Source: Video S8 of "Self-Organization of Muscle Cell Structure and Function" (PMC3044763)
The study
The authors grow single ventricular heart muscle cells from 2-day-old neonatal Sprague Dawley rats on micropatterned adhesive islands of set shape (for example triangle, square, circle). They compare the cells' internal organisation and contraction with a computer model, to ask how the shape of the cell's boundary relates to its contractile structure and function.

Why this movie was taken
It shows one living, spontaneously beating cell on a square fibronectin island on a soft polyacrylamide gel (about 3 kPa), so that the cell is able to deform its substrate. Cells were used after about 72 h in culture; in the traction experiments they were kept in Tyrode's solution at 37°C. This is a single-panel differential interference contrast (DIC) view: grey levels show relief, and there is no fluorescent marker. No drug or genetic treatment is stated. Acquired at 21.7 frames per second (about 46 ms apart); the clock at top left runs from 0 to 185 ms. Scale bar 10 µm.

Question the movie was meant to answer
How do the outline and dimensions of a square cell change, if at all, during a beat?

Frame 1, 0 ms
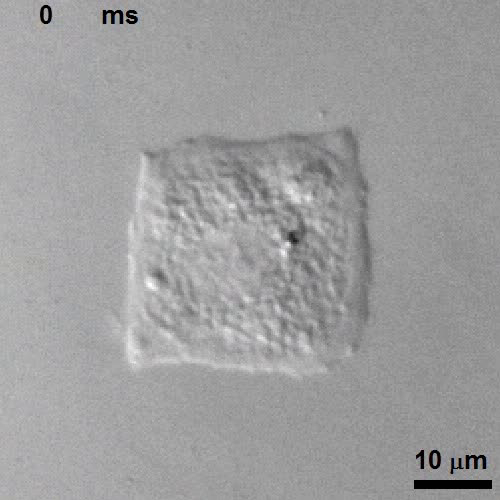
This is a single neonatal rat ventricular myocyte that has spread over a fibronectin square and taken its shape, with sides of about 27-29 µm between corners. In such cells, integrin adhesions, usually densest at the corners, anchor myofibrils to the substrate. During each spontaneous beat, an action potential opens L-type calcium channels, the sarcoplasmic reticulum releases more calcium, and troponin lets myosin pull on actin so that sarcomeres shorten. Calcium reuptake then relaxes them. On a roughly 3 kPa gel the adhesions can move inward with the substrate, so the movie tests whether the square shrinks evenly, shortens along one axis, or bows inward between its corners.

The cell now looks spread and is probably at or near rest, though one frame cannot exclude early contraction. Three corners are drawn to points and the fourth is blunter. The left and right sides already bow outward by roughly 1.5-2.5 µm, and the uneven upper edge lies on or just outside the line joining its corners, so no margin is pulled into the inward arc that strong resting tension between corner anchors would give. The granular cytoplasm, probably mitochondria packed among myofibrils, seems streaked along one diagonal, but DIC exaggerates relief in that direction, so fibre alignment is uncertain. Faint curved ridges already cross the upper right corner. A smoother central area may be the nucleus. Two dense granules, perhaps vesicles or lipid droplets, can serve as internal markers of shortening.

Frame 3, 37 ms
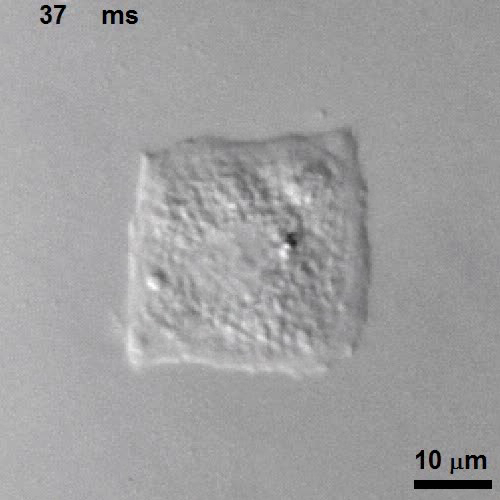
The cell has entered the first phase of a beat, with its interior drawing together before its boundary moves. The granule beside the smooth central area has shifted roughly 0.3 µm inward and toward the lower edge, and the granule near the left side about 0.2 µm inward. Cytoplasmic texture on the left and right sides of the cell has moved about 0.1 µm toward the middle from each side, and texture above and below by about half as much. The interior is therefore about 1% shorter, rather than drifting as a whole. The corners hold their places to within about 0.1 µm, and the edges also stay put within what can be resolved.

This fits sarcomeres starting to shorten as calcium binds troponin, while the adhesions still hold the margin. Internal shortening can take up slack and stretch elastic elements in series before enough force reaches the corners to displace the gel visibly. The shifts are small, and a slight change in height or focus could alter the granules' relief, but inward motion from every side is hard to explain by focus alone. Continued inward movement, followed by the edges, would confirm the onset of contraction.

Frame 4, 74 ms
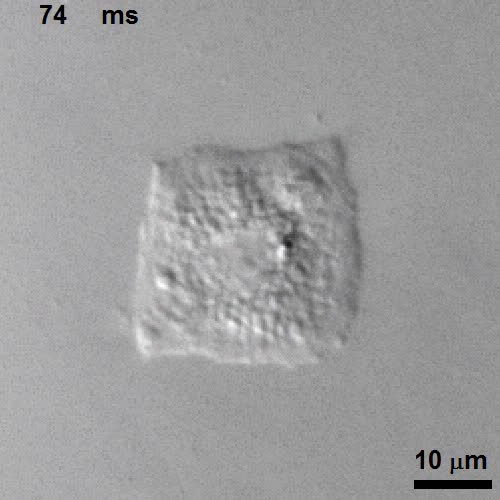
The myocyte is now shortening fast, and its adhesions are dragging the soft gel inward, confirming that the earlier small inward shifts were the onset of a beat. All four corners have moved about 1.7-2 µm toward the centre in 37 ms. The sides have shortened roughly 8-10%, slightly more across the width than the height, so the cell shrinks from all sides and stays nearly square. A speck just outside the upper margin also moves about 0.8 µm toward the cell's centre, suggesting that the gel is being pulled.

The left granule travels about 1.2 µm inward while the one near the centre moves about 0.5 µm, as expected if shortening converges on the middle. The convergence point lies in the smooth central area, which shortens by about the same fraction as the cytoplasm around it, so the probable nucleus is being squeezed along with the cell. The left and right sides were already bowed outward and bow only slightly more now. Near-equal shortening along both axes is what myofibrils pulling in more than one direction would give, though their layout is not visible here. The coarser cytoplasmic relief may reflect bunching and thickening of the cell, although DIC does not measure height.

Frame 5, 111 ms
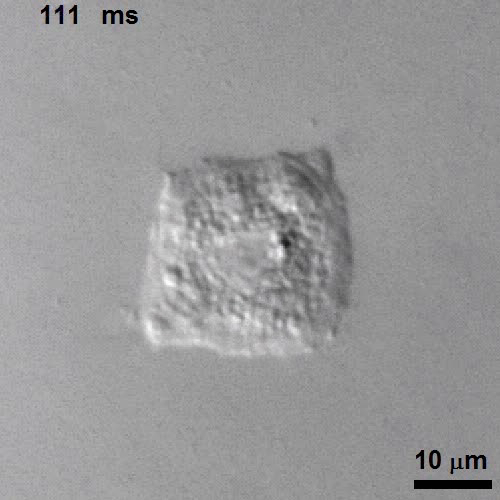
The myocyte is still shortening, and its myofibrils keep outpulling the gel's resistance. Each corner has moved another 1.5-2.1 µm inward, much as in the previous interval, so force probably has not yet begun to fall and the peak may still lie ahead. The sides lose a further 9-13% or so between corners, leaving them roughly 16-22% shorter than at rest. The speck outside the upper margin moves almost another 1 µm toward the cell's centre, more evidence that adhesions are carrying the gel with them.

Shortening is nearly equal along both axes. The left and right sides move about 1.1-1.3 µm at their midpoints, close to the sideways part of the corners' motion, so their outward bow grows by only a few tenths of a micrometre and is weak evidence for tension directed mainly at the corners. Near the upper right corner, the curved ridges that were faint at rest crowd together and deepen across the corner's diagonal. These are probably folds of membrane and cortex buckling as that region is compressed, though myofibril bundles thrown into relief are possible. The granule beside the smooth central area moves only about 0.2 µm because it lies some 4-5 µm from the point where shortening converges, inside that smooth area.

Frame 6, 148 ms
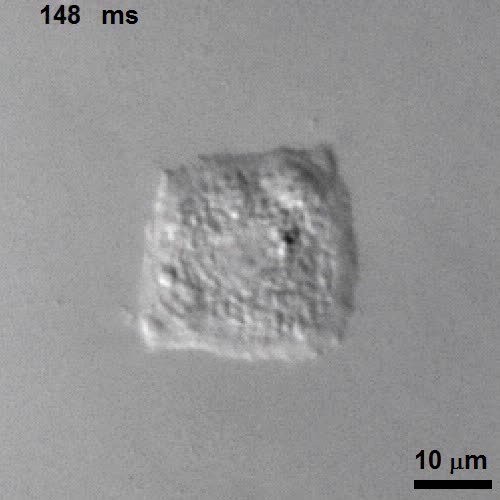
The myocyte has passed peak shortening and is starting to relax. All four corners have reversed and moved outward by roughly 0.4-0.9 µm, the blunter one farthest, so the sides have regained a few percent of their length but remain well short of rest. The 111 ms state is the shortest one sampled; the true peak may have fallen between frames. Calcium reuptake by SERCA, with some export by the sodium-calcium exchanger, is probably letting cross-bridges detach, while recoil of the stretched gel and compressed elastic elements such as titin re-extends the cell. This first recovery is smaller than either preceding inward step, as expected while some cross-bridges still hold force, or if this interval contains the end of shortening as well as the start of relaxation.

The left granule returns about 0.6 µm outward, and the granule near the nucleus about 0.5 µm toward the upper right corner. The ridges near that corner are still about as deep as at 111 ms, only less sharply separated, so the region remains compressed. The left and right sides still bow outward about as much as before.

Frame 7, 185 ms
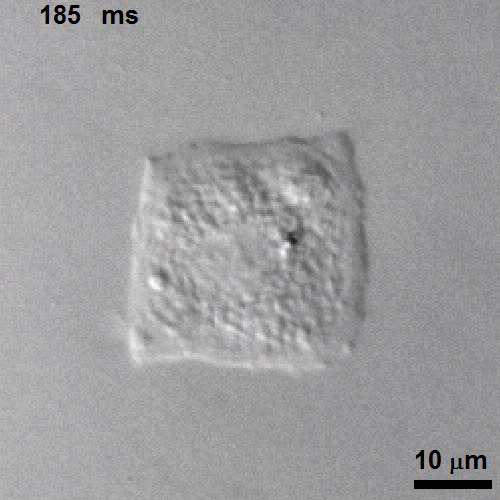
The myocyte is relaxing quickly, as falling calcium probably lets cross-bridges detach and the stretched gel pulls its adhesions back out. Three corners move outward about 2.7-2.8 µm and the blunter one about 1.9 µm, re-extending the sides by some 11-20% over their 148 ms length. They reach roughly 26-28 µm, still about 1 µm or less short of rest. The speck outside the upper margin retreats about 1.3 µm, as expected of elastic gel recoil. Recovery is now faster than before; the previous interval may have straddled the true peak, so its small step need not mean lingering cross-bridges.

The left granule returns about 1.3 µm and the one near the nucleus only about 0.5 µm, but this matches their distances from the centre: the interior stretches by close to 12% along both axes, so re-extension is nearly even inside the cell. The upper edge flattens and the side bowing eases slightly, while the corner ridges now soften almost to their resting depth, supporting reversible folding. The square thus shortens and recovers along both axes, although the clip ends before full relaxation.

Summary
A neonatal rat ventricular myocyte on a soft square island works as a contractile network tied to a spring. In cells like this, each action potential triggers calcium release, sarcomeres shorten, and adhesions pass the force to the gel. Calcium removal then lets the cell and gel re-extend.

At 0 ms the cell is spread and near rest, about 27-29 µm between corners, with its left and right sides already bowed outward. By 37 ms the interior has drawn about 1% toward the middle from all sides while the outline holds. By 74 ms all four corners have moved inward, and at 111 ms the cell reaches the smallest state sampled, roughly 16-22% shorter along its sides. Shortening converges on the smooth central area, probably the nucleus, which is compressed along with the rest. A speck just outside the cell moves about 1.8 µm inward by then, which suggests that the gel is pulled along. Recovery has begun at 148 ms and is nearly complete at 185 ms, when the sides are within about 2-4% of rest. The corners return to within about 0.4-0.8 µm of their starting places, so the adhesions probably carried the gel rather than slipping. The study's bead map of a beating square cell likewise shows gel drawn inward and then released, mostly near the corners and one side. Calcium, sarcomeres and force were not imaged in this movie.

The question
Yes, the square shrinks and recovers along both axes. Comparing 0 with 111 ms, the top side falls from about 27 to 21 µm (about 22%), the left from about 27.5 to 22.5 µm (about 19%), the bottom by about 18% and the right by about 16%. Width at mid-height falls slightly less, about 15-18%. The area enclosed by the corners drops by about a third. The cell stays roughly square, and the outward bow of its left and right sides, present at rest, grows only by a few tenths of a micrometre. No side bows inward. The 148 and 185 ms frames show the reversal.

The movie answers this clearly for one beat of one cell. It answers only partly for the exact peak and duration: sampling is coarse, full relaxation is not shown, and the 37 ms clock steps disagree with the stated 46 ms interval.

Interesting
1. Curved ridges across the upper right corner, faint at rest, crowd together and deepen at 111 ms, stay deep at 148 ms and soften by 185 ms. Membrane and cortex may buckle there under compression, or myofibril bundles may stand out. Folding is moderately likely. Fast confocal imaging with membrane and actin labels would separate these.

2. The interior converges by 37 ms before the corners move. Sarcomeres may first take up internal slack and stretch elements in series with the adhesions. Confidence is moderate: the motion is inward on every side, but only about 0.1-0.3 µm and seen in one frame. Imaging labelled Z-discs, calcium and gel beads together at several hundred frames per second would test it.

3. The largest re-extension step, between 148 and 185 ms, exceeds the largest shortening step by about a third at three corners. In human stem-cell-derived cardiomyocytes, single sarcomeres also extend faster than they contract, by 29-38% at maximum (PMC13574337), though whole-cell steps sampled this coarsely are not the same measure. Stored elastic energy in the gel may speed relaxation, alongside titin recoil and calcium reuptake. The timing is suggestive, the cause uncertain. Comparing relaxation across gel stiffnesses while recording calcium, with and without partial SERCA inhibition, would help separate these contributions.

